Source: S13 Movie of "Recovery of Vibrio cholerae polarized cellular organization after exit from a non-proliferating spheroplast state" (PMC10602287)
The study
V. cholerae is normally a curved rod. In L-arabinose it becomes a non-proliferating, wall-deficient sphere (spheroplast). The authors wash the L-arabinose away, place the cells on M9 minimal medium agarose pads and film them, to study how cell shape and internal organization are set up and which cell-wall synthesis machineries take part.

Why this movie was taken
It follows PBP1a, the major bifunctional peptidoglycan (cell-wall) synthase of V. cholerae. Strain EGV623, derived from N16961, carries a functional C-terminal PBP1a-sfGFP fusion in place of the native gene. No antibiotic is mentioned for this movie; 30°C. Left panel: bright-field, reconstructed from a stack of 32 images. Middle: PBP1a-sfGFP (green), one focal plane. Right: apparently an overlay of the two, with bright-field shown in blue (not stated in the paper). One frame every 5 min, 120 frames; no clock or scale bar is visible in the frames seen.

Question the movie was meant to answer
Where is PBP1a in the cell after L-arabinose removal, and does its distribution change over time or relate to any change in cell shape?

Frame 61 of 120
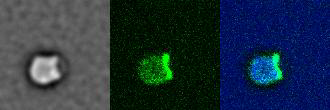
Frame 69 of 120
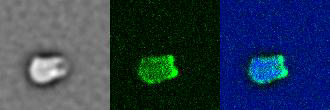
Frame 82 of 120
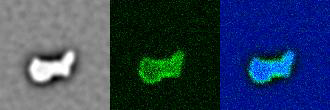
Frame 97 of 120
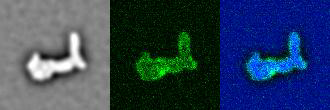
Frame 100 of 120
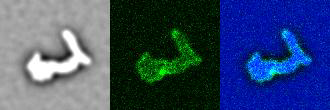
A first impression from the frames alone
PBP1a dominance switches from one corner to the other, and the last corner to hold it becomes the arm. Seen: at frames 65-72 the lower corner carries strong PBP1a and bulges ahead. By frame 75 it has lost most signal and the band caps the upper corner, and at 79 only the upper tip stays bright. The arm then extends from that upper corner (82-86), while the lower corner yields only a short stub later. Inference: the last PBP1a-holding corner may be selected as the growing pole, or both may follow the last place where the periplasm is being closed. The earlier bulge did not predict the winner. This is one cell, so chance is possible.

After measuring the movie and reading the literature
Last corner holding wall enzyme grows first
In one recovering cholera cell (the only one filmed with this label), a band of the wall-building enzyme PBP1a lay evenly across a two-cornered front, then cleared from one corner around the time that corner paused, while the corner that kept it became the first arm; whether this is more than coincidence is untested.

The tests this claim needs come first, because none could be run: blind scoring of many two-cornered PBP1a cells, z-stacks of the green channel, and co-imaging of MreB or new wall. There is one PBP1a movie and one cell. The nearest proxy, whether the corner with the last trapped periplasm becomes the largest arm, holds in 1 of 2 informative movies (S3 yes; S2 no); S1, S21 and S28 form a single lobe.

When this spheroplast recovers, its cytoplasm grows around a pocket of excess periplasm, giving a front with two corners. PBP1a forms a bright band across it. The first reader saw dominance jump from the lower to the upper corner, which then became the arm.

Half of this stands. The lower corner was never clearly dominant: peak brightness differed by at most about 7% from frame 56 to 73, with a modest lower bias in summed signal in some frames. At frames 74-76 the lower half's excess fell from 8610 to noise, with a small rebound at 77-79, while the upper half stayed near 7000-8500 until 75 and had gone by about 80. The upper corner gained nothing, so the band shortened from one end.

Growth was also one-sided. The lower edge stood still from frame 72 to 81 while the upper edge advanced into the arm (a check agrees, with a caveat on its lower ray). The pause begins one to two frames before PBP1a leaves, so the loss did not start it. From frame 82 the lower corner grew again with no band. This argues against PBP1a choosing the pole. Bleaching and splices are excluded; a band displaced in depth is not, since green is a single plane.

The best reading, inferred, is a common cause: PBP1a stays where the envelope is still closing, and that side is still advancing. The authors report PBP1a at the leading edge until elimination and assign branching to PBP2/MreB. The fit is imperfect: the pocket stays near the midline while PBP1a moves off it. Chance is a serious rival.

Fig 2B prints this very cell, including the one-corner cap at 380', without comment, and the authors say what marks branch sites is unknown. A limited search found nothing on corner choice. What is new is a one-cell association, a lead for a larger count.

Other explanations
1) Chance in one two-cornered cell (about 0.25). For: 50% prior, n = 1, symmetric until f73, and the proxy is 1 of 2. Against: pause and loss fall within two frames, which shows association, not prediction.
2) PBP1a retention drives or selects the growing pole (about 0.12). For: the retaining corner grows, the emptied one does not for f74-81. Against: the pause precedes the loss; from f82 the emptied corner resumes with no band; drugs assign branching to PBP2/MreB.
3) Lower part of the band leaves the focal plane (about 0.1). For: green is one plane, bright-field is rebuilt from 32 planes over +/-1.6 um. Against: the corner keeps body-level signal and total green rises. Cannot be excluded without z-stacks.
4) Bleaching, clipping, splice or display (<0.03): one-sided loss, rising total, no splice.

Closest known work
Nearest and only paper opened: PMC10602287 (source). Same: this cell, PBP1a at the leading edge until elimination, then branching by PBP2/MreB. Left as new: the one-sided loss, the lower-corner pause, and its match with the arm, in one cell. Its reference 49, known only through the source text, reports aPBPs for engulfment and Rod complex for branching; not found or opened. Abstract excerpts only, not opened: PMC7002073 (E. coli aPBPs repair wall, do not set rod shape), PMC4401780 (V. cholerae sphere formation under antibiotics), PMC8092314 (aPBP synthesis and integrity in V. cholerae), PMC3240611 (growth-zone formation in fission yeast spheroplasts). None of these excerpts mentions corner choice.

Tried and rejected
Dominance switch: rejected, near-symmetric then shortening from one end. Transfer to the upper corner: no rise. PBP1a loss starting the pause: the pause comes first. Bleaching and splices: rejected. PBP1a simply sitting on the pocket: poor fit. General rule: 1 for, 1 against, 3 uninformative. Ray-based lower reach is mid-front from about f71 and invalid after f91; fixed-row edges preferred. Bright PBP1a at the lower flank, f89-96, is at neither corner and does not mark an arm there, a further sign that PBP1a brightness alone does not predict one. Needed but not possible: more PBP1a cells scored blind, z-stacks, MreB or D-amino acid co-imaging.

